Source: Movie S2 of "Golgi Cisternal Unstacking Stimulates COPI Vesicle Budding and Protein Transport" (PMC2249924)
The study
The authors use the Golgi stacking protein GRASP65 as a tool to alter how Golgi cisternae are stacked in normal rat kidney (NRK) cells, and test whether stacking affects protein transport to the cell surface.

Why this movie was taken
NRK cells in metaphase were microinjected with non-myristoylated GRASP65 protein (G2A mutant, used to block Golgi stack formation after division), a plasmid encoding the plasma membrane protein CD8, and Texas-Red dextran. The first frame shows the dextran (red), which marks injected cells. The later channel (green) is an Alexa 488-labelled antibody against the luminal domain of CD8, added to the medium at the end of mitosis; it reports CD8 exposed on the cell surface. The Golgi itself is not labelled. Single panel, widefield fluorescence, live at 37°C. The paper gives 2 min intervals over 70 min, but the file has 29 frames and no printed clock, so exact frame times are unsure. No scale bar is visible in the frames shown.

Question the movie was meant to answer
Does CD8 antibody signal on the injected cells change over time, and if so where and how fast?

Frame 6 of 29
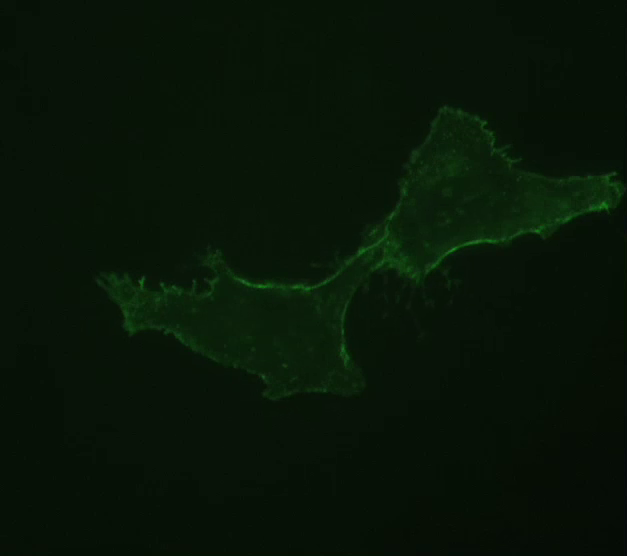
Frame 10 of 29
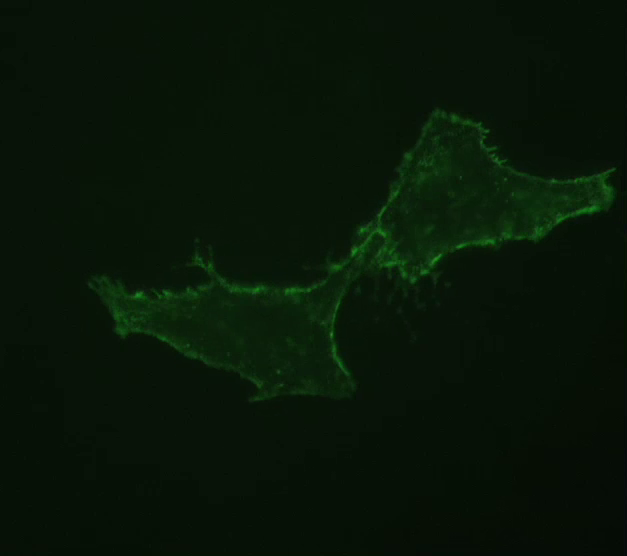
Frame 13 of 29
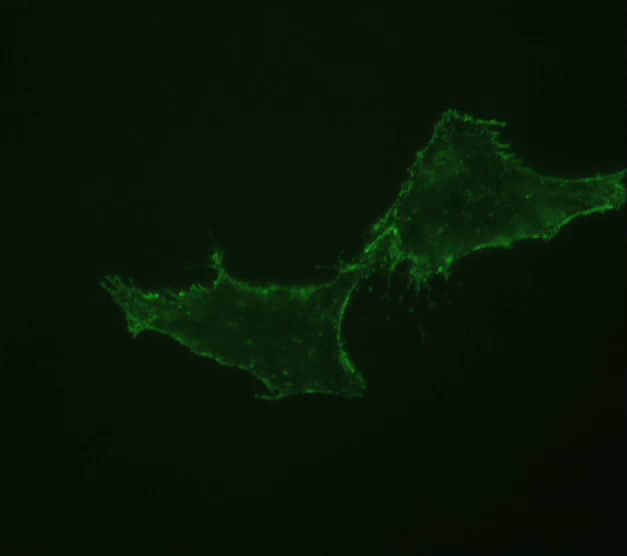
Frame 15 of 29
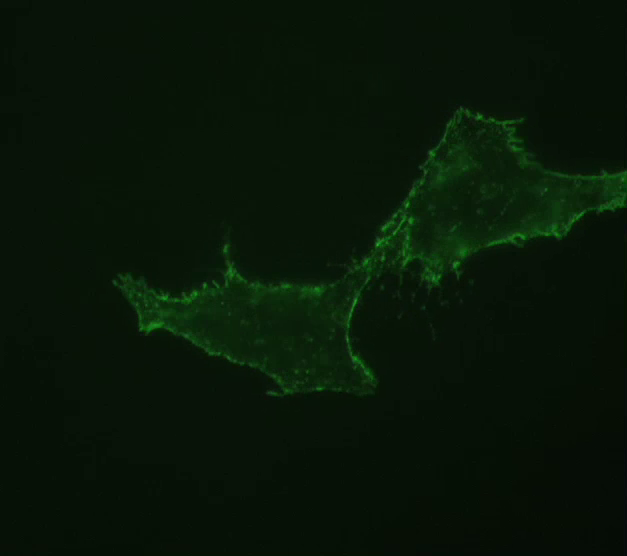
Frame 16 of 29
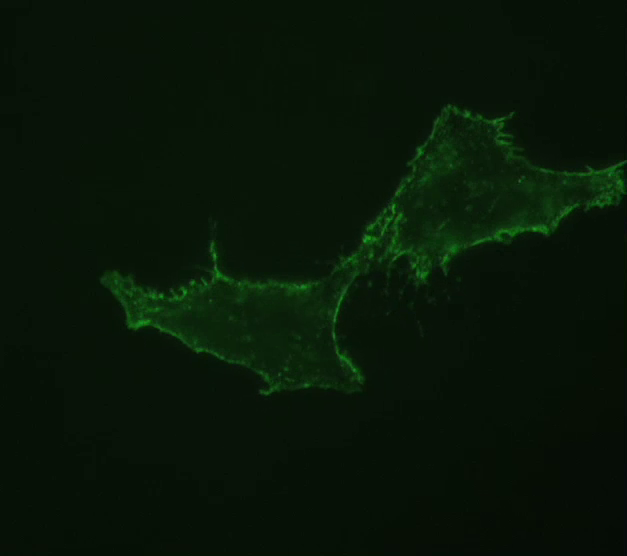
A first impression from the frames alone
Membrane remnants on the substrate may be a built-in control separating CD8 delivery from slow antibody binding. Seen: beads and threads outside the upper daughter are already labelled early, become clearer up to about frames 9-16, then stay faint or fade while both cell bodies and margins keep brightening. Known: a remnant cut off from the cell gets no new Golgi cargo but sits in the same antibody. Inference: if lagging antibody binding caused the late rise, cut-off remnants should brighten too. Their failure to do so favours real delivery, a point the notes leave open. Caveats: the signal is near background, slightly off-tone in the encoded file, sensitive to focus and bleaching, and some remnants may still be tethered.

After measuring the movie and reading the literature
Abandoned membrane specks stop brightening while cells continue
In one movie of one dividing cell pair, seven of seven tiny membrane specks left on the glass gained less late antibody signal than the cells did, which fits continued protein delivery to the cells rather than slow antibody binding, but whether the specks are truly cut off was not tested and the early minutes used for the transport rate are not covered.

What is missing comes first. No test here shows that the specks are severed from the cell, that their signal is CD8, or what defocus would do; the movie has one channel, no visible uninjected cell and no raw data. All counts come from one cell pair.

As the daughters spread after division, the upper one has thin threads of membrane on the glass below its lower edge. By about frame 8 several have become separate beads, fixed in place once drift is removed. They look like retraction-fibre remnants, which NRK cells are known to shed.

The observation holds. Beads roughly double by frames 8-11, then level off: 7 of 7 end below the cell's relative gain (median 0.84 against 1.57), and 6 of 7 lag it between frames 12-15 and 21-24 (0.82 against 1.26). Artificial beads re-encoded at the same file size showed that a 1.2-1.3-fold rise survives in the median.

Several measurements pull the other way. One bead, B3, rises 1.35-fold over frames 12-15 to 21-24. From 25-26 to 27-29 the beads keep pace with the cell (1.07 against 1.03). The whole-field measure is level rather than falling, so I claim a plateau, not a fade. An attached left margin ends at only 1.06 and an upper body patch is flat to frame 20. Two of ten synthetic flat beads falsely fell. Focus changes at frame 12 and the encoder refreshes at frame 25.

The meaning is partly supported. If the late rise were only antibody catching up with exposed CD8, the beads should share it; by count they do not, while the upper margin beside them reaches 1.66. Continued delivery to the cells is the simplest account, at about 50%. In Movie S1 attached fibres brighten, but no severed ones were seen to compare.

The control fails where it matters most. The paper describes a linear rise in the first 30 min. In early frames beads rise 2.08-fold against 1.63-fold for the cells, still partly tethered. Binding, diffusion along tethers and collapse into beads all predict that.

The paper already has a stronger control: the N73 peptide cuts the slope by about 75%. Fig 3B shows the remnants unremarked. Shed beads are known; using them as a supply-free reference I did not find in print. It is a modest, single-movie idea, best tested with a membrane dye, raw images, and antibody added after transport is blocked.

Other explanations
1. Bleaching, membrane loss or antibody loss from small beads hides continuing binding: about 22%. For: six of seven beads fall between 12-15 and 21-24, B4 to 0.36. Against: bleaching and antibody off-rate should act on the cell too, and the whole field does not clearly fall. Bead-specific loss is not excluded.
2. Focus loss and encoding: about 14%. For: sharpness change at frame 12, softening after 20, refresh at 25; two of ten synthetic flat beads falsely fell. Against: the synthetic median recovers a 1.2-1.3x rise, wider apertures agree, and beads are already flat at frames 12-20. Defocus itself was not modelled.
3. Late binding on poorly reached membrane (under the cell, at the contact), while exposed membrane labels fast: about 10%. For: the exposed left top margin ends at only 1.06. Against: the upper margin beside the beads reaches 1.66, though folding there could add to this.
4. Non-CD8 debris that binds antibody: about 4%. Against: several beads are first seen on threads running to the labelled margin. Not tested.
The early bead rise (binding, CD8 diffusing along tethers, or threads collapsing into beads) cannot be separated here.

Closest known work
Nearest opened: PMC2249924, the same movie. Same: the rise is read as delivery, with N73 as the control. Differs: remnants are not used.
PMC9950420 (opened, passages): NRK retraction-fibre swellings mature into migrasomes that detach; same cell type and structure, but TSPAN4-GFP and FM4-64 rather than antibody label or delivery.
PMC5674152 (opened, passages): retraction fibres break and migrasomes detach; about integrin and matrix.
Not opened, search summary only: PMC7614879 (oncogenic Ras severs retraction fibres in division), PMC6660245 (GRASP loss raises trafficking).
Left as new: only the use of such remnants as a supply-free reference for antibody binding, from seven beads in one movie. Title-and-abstract searches found no match, which is weak evidence of absence.

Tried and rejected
Automatic rim intensity: mask grows with the halo; it read nearly flat (14.2 to 14.8 from frame 10 to 29), so fixed margin regions were used instead. Synthetic test at 43 kB: beads erased or unstable; only the size-matched run used. 'Beads fade': dropped, as the field measure is flat and frame 25 is a refresh. Left-stalk outer bead as a before-and-after case: too short, moving, refresh at the break. Whole-field measure for the early phase: it reads 0.88 at frames 2-3, a far smaller early rise than the beads, but its noise floor is high (empty region about 2,300 of 5,000), so it is not decisive either way.

